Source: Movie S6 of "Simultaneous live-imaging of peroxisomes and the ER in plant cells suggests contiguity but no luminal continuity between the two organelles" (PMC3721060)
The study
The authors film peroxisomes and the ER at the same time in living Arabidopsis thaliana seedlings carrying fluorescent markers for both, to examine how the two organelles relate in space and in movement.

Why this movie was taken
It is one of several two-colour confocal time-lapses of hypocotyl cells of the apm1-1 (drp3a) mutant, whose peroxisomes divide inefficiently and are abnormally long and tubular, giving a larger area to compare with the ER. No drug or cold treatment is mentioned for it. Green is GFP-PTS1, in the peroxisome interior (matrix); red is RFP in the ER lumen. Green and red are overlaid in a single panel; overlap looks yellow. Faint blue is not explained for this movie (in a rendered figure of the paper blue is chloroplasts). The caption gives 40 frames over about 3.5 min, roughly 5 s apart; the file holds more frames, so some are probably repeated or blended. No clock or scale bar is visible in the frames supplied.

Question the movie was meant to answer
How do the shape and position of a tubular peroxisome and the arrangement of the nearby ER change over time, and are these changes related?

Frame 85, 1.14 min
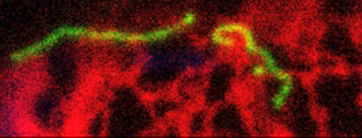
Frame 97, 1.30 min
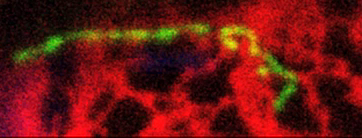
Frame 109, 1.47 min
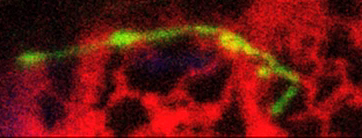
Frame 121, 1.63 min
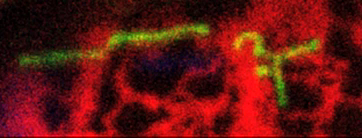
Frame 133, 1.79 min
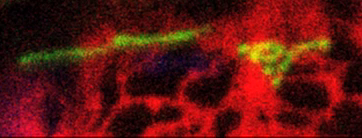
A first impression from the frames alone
Break at the elbow followed by rearrangement into a Y: candidate fission at a long-lived ER contact point. Seen: the limb and shaft are continuous through the elbow up to 1.40 min, and the elbow overlaps or borders an ER junction in most panels from 0.33 min. At 1.47 min a gap without GFP-PTS1 separates the ER-overlapped shaft from an ER-free limb, and by 1.59 min the two parts occupy different directions, one pointing outward and one along the shaft. The notes favoured abutment. Established: apm1-1 impairs DRP3A, but DRP3B remains, and ER contacts mark division sites on some other organelles. Inference: continuity before, a gap, then independent movement is what a fission at an ER-marked site would give. Two peroxisomes already abutting, a very thin bridge or a bent part out of focus would look the same.

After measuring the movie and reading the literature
Peroxisome bend dims once; division not supported
A bent, tube-shaped peroxisome in a plant cell shows a dim spot at its bend in one scan, but five seconds later a bright straight arm of about the original length is there beside a new side arm, so this single event is better read as bending and branching than as division.

The first reader saw a tubular peroxisome break at its elbow, beside an ER junction, and rearrange into a Y, and proposed fission at an ER contact. This is one event in one organelle, and the decisive tests (membrane marker, faster scans, z-stack) cannot be run on this file.

The movie holds about 44 real scans, 4.9 s apart. The "break" occupies one. In it GFP at the elbow really dips, to 0.34 of the tubule's median against 0.54-0.78 in 19 of 19 other scans. It is not empty: about a third of the signal remains. The real break in this movie, between the long and short tubules, reads -0.02 to 0.20 in 9 of 10 scans from 76 to 130.

In the next scan the lower arm of the Y runs bright from node to tip. It is 48 px long, like distal shaft plus limb before (48-52), unlike the limb alone (27-32). It carries 1.47-1.63 times the limb's signal in 81 of 81 measurement settings, so a severed limb alone does not account for it. The simplest reading is that the bent arm straightened. The branch is extra: it grows 32, 44, 51 px while hook and proximal shaft lose signal and the total stays steady. Whether it grew or slid past is untested.

Several measurements go the other way. The new arm is 8-25% short of limb plus shaft in all 81 settings. The branch's signal is also compatible with a freed distal shaft. And when the tips of the two separate tubules touch, they read 0.47-0.58, so continuous GFP cannot rule out abutting tubules. I therefore put "no completed division here" at about 82%.

The ER part fails its test: over 14 scans red at the elbow is no higher than at randomly shifted positions (p = 0.50). Nanoscale contacts are beyond this test.

For comparison, the longer tubule shows inner dips below 0.50 in 7 of 28 scans, followed by 0.55-1.24 at the same position; the deepest recovers only partly. In 2 of 3 other movies opened, Ys or side arms form with no gap seen.

The paper reports a break in this movie, but between the two tubules (Fig. 4D panels 2-3); panel 4 shows the Y, and the dip scan is omitted. Sliding tubules appear in Fig. 3D. Matrix gaps on connected peroxisomes are known in mammalian cells, and thin regions in an ER mesh in plant mitochondria.

Seen: a one-scan dip, its refilling, a Y. Untested: the cause of the dip and the origin of the branch. Nothing new is left beyond a single transient dip.

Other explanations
1. FISSION AT THE ELBOW, freed shaft becoming the outward branch. For: deepest dip, then a Y; branch signal fits; DRP3B may remain (established). Against: the limb must gain about 50% signal and lengthen from 27 to 48 px within one scan, or rejoin the node; authors saw no red-green fusion in 80 tubules. About 8%.
2. TWO TUBULES ALREADY ABUTTING, briefly parting. For: the real break reads 0.47-0.58 when its tips touch, so continuity is weak evidence; strands converge near the elbow early. Against: same length and signal argument. About 10%.
3. OVERLAPPING TUBULES SLIDING (hook/shaft/branch over bead/distal shaft/limb); a variant of the best reading with no elbow fission. For: hook shortens as branch grows; sliding shown in Fig. 3D. Against: shaft cross-section (958-1057) not above single limbs (916-1077). About 20%, within the 82%.
4. FOCUS OR RASTER MOTION as the whole cause of the dip. For: other parts changed shape in the same scan. Not separable from thinning.
5. ER-MARKED DIVISION SITE. The shift test finds no ER enrichment (p = 0.50). It uses diffraction-limited luminal RFP, so a nanoscale contact is not excluded. About 2%.

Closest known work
NEAREST, opened: PMC3721060 (source). Same movie; ER-associated breaking elsewhere in it, branching, Y shapes and sliding are reported. Left as new: only that one elbow dims for one scan, which is not a biological finding.
Opened: PMC4585081, plant mitochondria in the ER mesh: narrowing before every fission seen, matrixules, beads-on-a-string. Similar geometry, other organelle.
Opened: PMC4467191, mammalian fission-deficient peroxisomes with segmented PTS1 signal on connected tubules. A matrix gap need not be a break; other species, more stable pattern.
Not opened (abstract): PMC4740372, peroxules and DRP3A/3B fission in plants.

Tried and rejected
Double thickness as a sign of two tubules: not found. ER enrichment at the elbow: not found, p = 0.50. GFP continuity as proof against abutment: rejected, since touching tips read 0.47-0.58. The longer-tubule minima in a check include some at the path ends (x about 40); a check excludes ends, and only those inner dips are used. Recovery of its deepest dip (scan 160, 0.27) was only partial in the next scan (0.55). Component counting in S5: unusable because of chloroplast shadows and neighbouring peroxisomes. Scan counting in S3/S5 failed. A path failure at frame 124 in a check was replaced by checks. No saturated pixels in scan 112 and steady total green exclude saturation and bleaching as the cause.

